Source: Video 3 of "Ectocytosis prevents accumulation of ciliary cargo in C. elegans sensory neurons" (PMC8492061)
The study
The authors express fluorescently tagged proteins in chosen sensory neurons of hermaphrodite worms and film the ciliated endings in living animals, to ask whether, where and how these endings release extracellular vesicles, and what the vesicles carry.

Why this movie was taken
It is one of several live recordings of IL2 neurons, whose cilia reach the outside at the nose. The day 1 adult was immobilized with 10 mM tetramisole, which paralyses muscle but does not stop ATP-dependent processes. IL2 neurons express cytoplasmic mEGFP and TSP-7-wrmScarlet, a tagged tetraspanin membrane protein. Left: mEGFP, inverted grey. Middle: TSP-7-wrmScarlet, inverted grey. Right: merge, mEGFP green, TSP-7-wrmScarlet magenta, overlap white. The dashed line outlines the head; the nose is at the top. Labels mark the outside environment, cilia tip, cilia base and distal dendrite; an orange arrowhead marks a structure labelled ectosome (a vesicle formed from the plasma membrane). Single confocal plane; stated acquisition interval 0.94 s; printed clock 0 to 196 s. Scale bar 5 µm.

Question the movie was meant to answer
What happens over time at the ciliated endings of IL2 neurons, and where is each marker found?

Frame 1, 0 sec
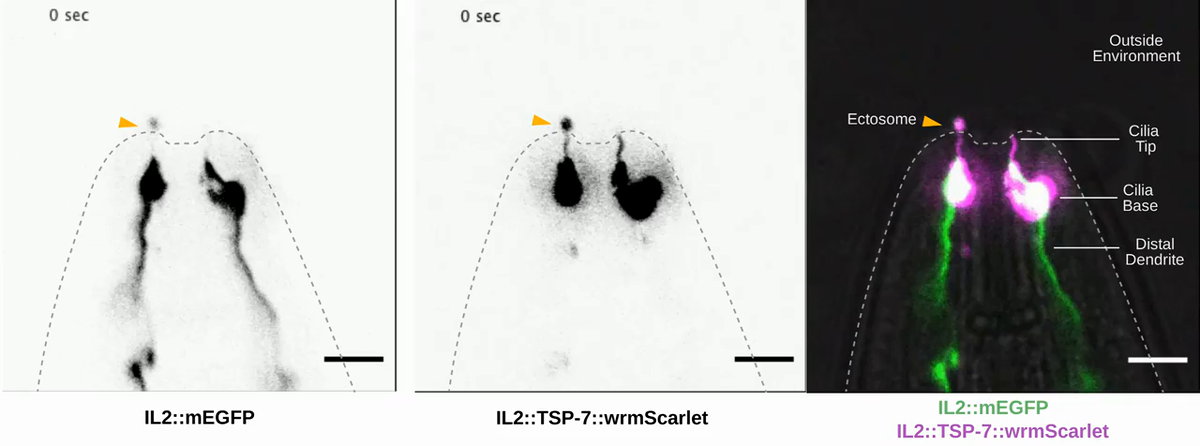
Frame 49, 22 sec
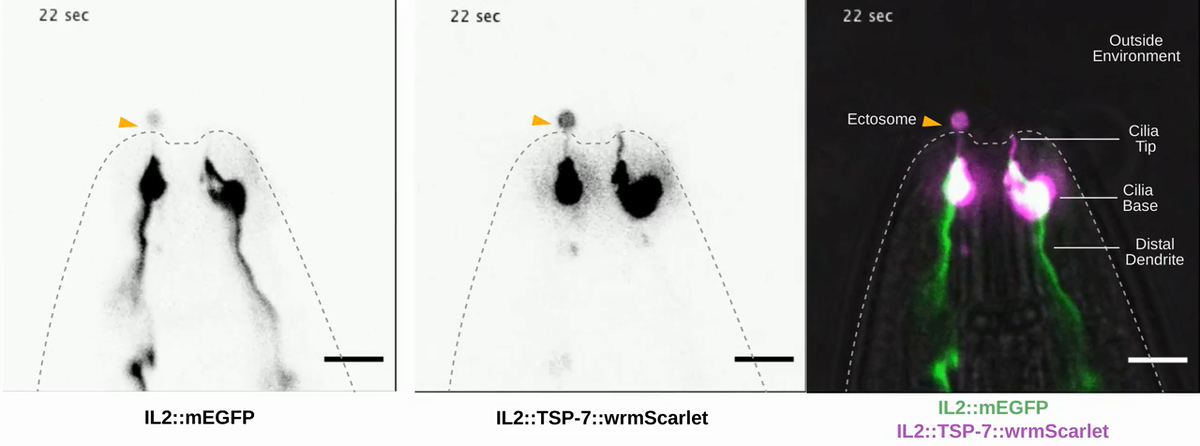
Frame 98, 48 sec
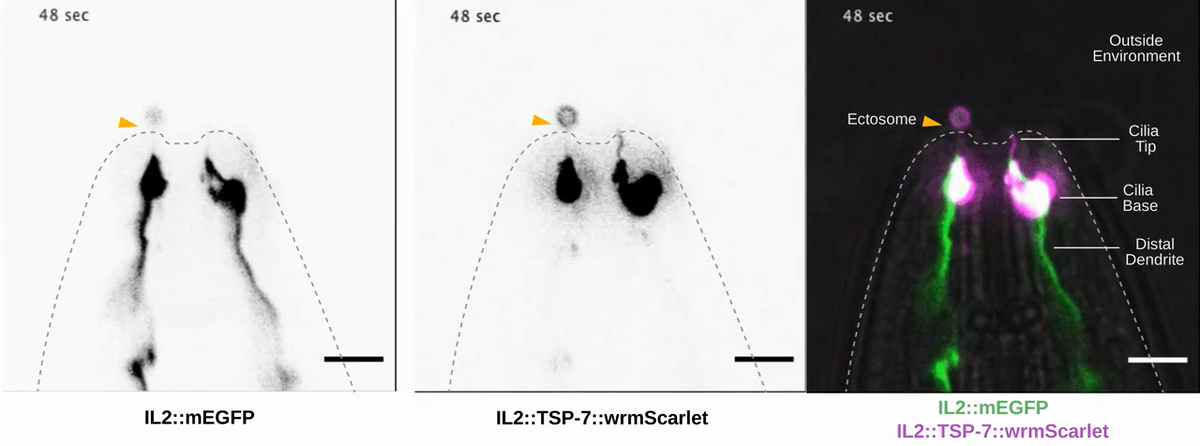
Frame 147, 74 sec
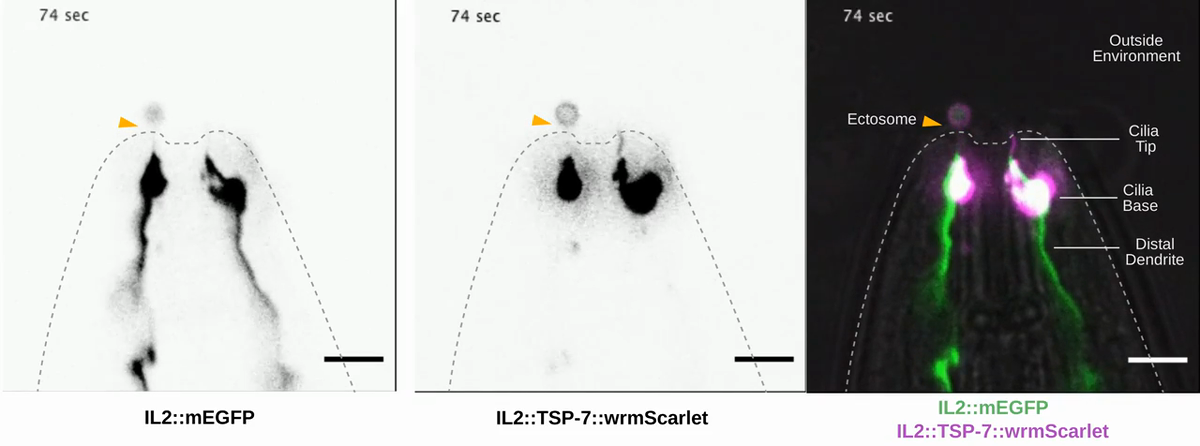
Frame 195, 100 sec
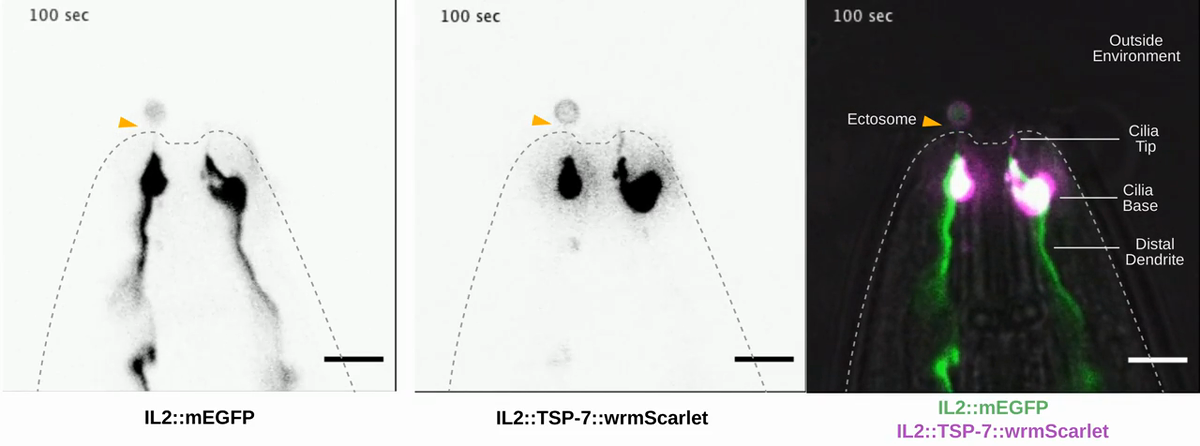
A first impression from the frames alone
The ectosome inflates in place at a nearly constant volume rate for about 150 s. Seen: the TSP-7 outline widens from about 1.0 µm (0 s) to 1.5, 1.8, 2.0-2.1, 2.2, 2.4-2.5 and 2.6-2.7 µm (152 s) while the bulb stays by the pore. Inference: the cube of these widths rises close to linearly with time, whereas a surface-limited process would give linear squared width. The growth therefore looks like a filling bulb limited by volume flow, for example pressure-driven flow through a resistive neck or steady water entry, rather than membrane added at a fixed rate. A constant rate over an almost twentyfold volume change means that rising membrane tension or supply exhaustion barely slowed it. Caveats: optical blur inflates the smallest widths, the late rim is faint, and only one plane was imaged.

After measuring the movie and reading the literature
Vesicle on a cilium tip slowly fills up
In one filmed worm, a vesicle budding from a neuron's cilium swells from about 0.8 to 2 micrometres over 160 seconds while taking in the cell's own fluid, but one focal plane cannot tell whether volume or surface sets the pace.

What decides between filling and surface growth is where the bulb sat relative to the focal plane, and this single-plane movie cannot show that. The evidence is also one vesicle in one animal.

The swelling itself is real. In 102 unique images, the bulb on the IL2 cilium grows from about 0.8 to 2.0 µm in the membrane channel and from 0.9-1.0 to 2.1-2.2 µm in cytoplasmic GFP. Volume rises 14-15-fold or 10-14-fold, less than the reader's twentyfold.

If the bulb was centred, a volume law fits much better than an area law, and a slowing curve fits better still. The slowing is not unanimous: model-free GFP width prefers a constant volume rate, and one shell fit allows it. More seriously, the ring's centre is too bright for the centred simulations. Area growth with 0.8 µm of drift reproduces the power, final size and centre brightness; volume growth with 0.5 µm of drift imitates slowing. The steady diameter across release argues against a large offset but does not exclude it. Constant volume flow is therefore neither shown nor refuted.

The GFP signal says more about what enters. After about 40 s its density is nearly flat while its total rises 2.4-fold. This favours inflow of cytoplasm over water alone. In the first 30 s GFP hardly increases while the bulb widens, so early dilution is possible. Bleed-through looks too small to explain it, but the red signal is near saturation then.

TSP-7 may stop entering after about 60 s, because it fades equally fast before and after release. The release rate is too imprecise to be sure, and reference regions fade unequally.

Video 2 shows another tip vesicle gaining GFP until about 156 s, but area and volume laws fit it equally. So growth repeats in one of three other movies opened; the law was testable in none.

The paper reports the event, about 2 µm in about 150 s with scission at 164 s, and calls it constant membrane flow. I found no growth curve in the passages, three figures and two supplements examined. The nearest opened work outside it is zebrafish bleb inflation by cytoplasmic inflow. What remains is a time course for one ectosome. Pressure, neck resistance, tension and osmotic effects were not tested. A z-stack recording in several animals would decide.

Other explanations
1. Constant-area growth with z-drift (about 0.25). For: simulated area growth with 0.8 µm drift and sz 0.4 gives p 3.49 (4.27 from 15 s), end diameter 1.95, centre/peak 0.58, all close to the data. Against: diameter does not jump when the vesicle is released and moves away. Centred area growth returns p 1.7-2.1.
2. Strictly constant volume with mild drift. For: 0.5 µm drift turns a true volume law into p 3.35-3.79, so the apparent slowing may be optical; model-free mEGFP width prefers p = 3. Against: centre/peak in that simulation is 0.31-0.39, below measured.
3. Water entry alone (about 0.1 for the whole event, 0.3 for the first 30 s). Against: nearly flat mEGFP density later. For: the early fall. Red bleed-through seems too weak (right stalk: TSP excess 130, GFP excess 5).
4. Blur or display artefact for all growth (under 0.03). Against: both channels and model-free widths agree. TSP-7 pixels approach saturation at first (maximum 250 at 0-8 s, 239 at 8-16 s), so the earliest widths and totals are the weakest.

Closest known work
PMC8492061 (opened in passages): same event, described as constant membrane flow; size and duration given, no growth law. PMC6391022 (opened in passages): zebrafish germ-cell blebs inflate by cytoplasmic inflow without change in total cell volume; same filling idea, different structure. PMC12633741 (opened in passages): PI(4,5)P2 changes C. elegans cilium-tip and base shedding; no growth kinetics in the passages read. PMC13083957, PMC12699424 (abstracts in search only): bleb expansion. Eight searches showed no ciliary ectosome growth law. Left as new: a diameter, mEGFP and TSP-7 time course of one ciliary ectosome.

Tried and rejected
Strong red bleed-through as the cause of the early GFP excess. Fitting bias alone as the cause of p above 3: centred simulations return 1.7-2.1, 2.7-3.1 and 3.9-4.2 for true 2, 3 and 4. Z-drift could not be rejected. Video 2 as a growth-law test was uninformative. A stop of growth at release is not firm: slope after release is -0.0035 +- 0.0038 (shell) and +0.0023 +- 0.0029 µm/s (ball), and the ball value overlaps its attached slope of 0.0031. A check gave no output and was replaced by a check.

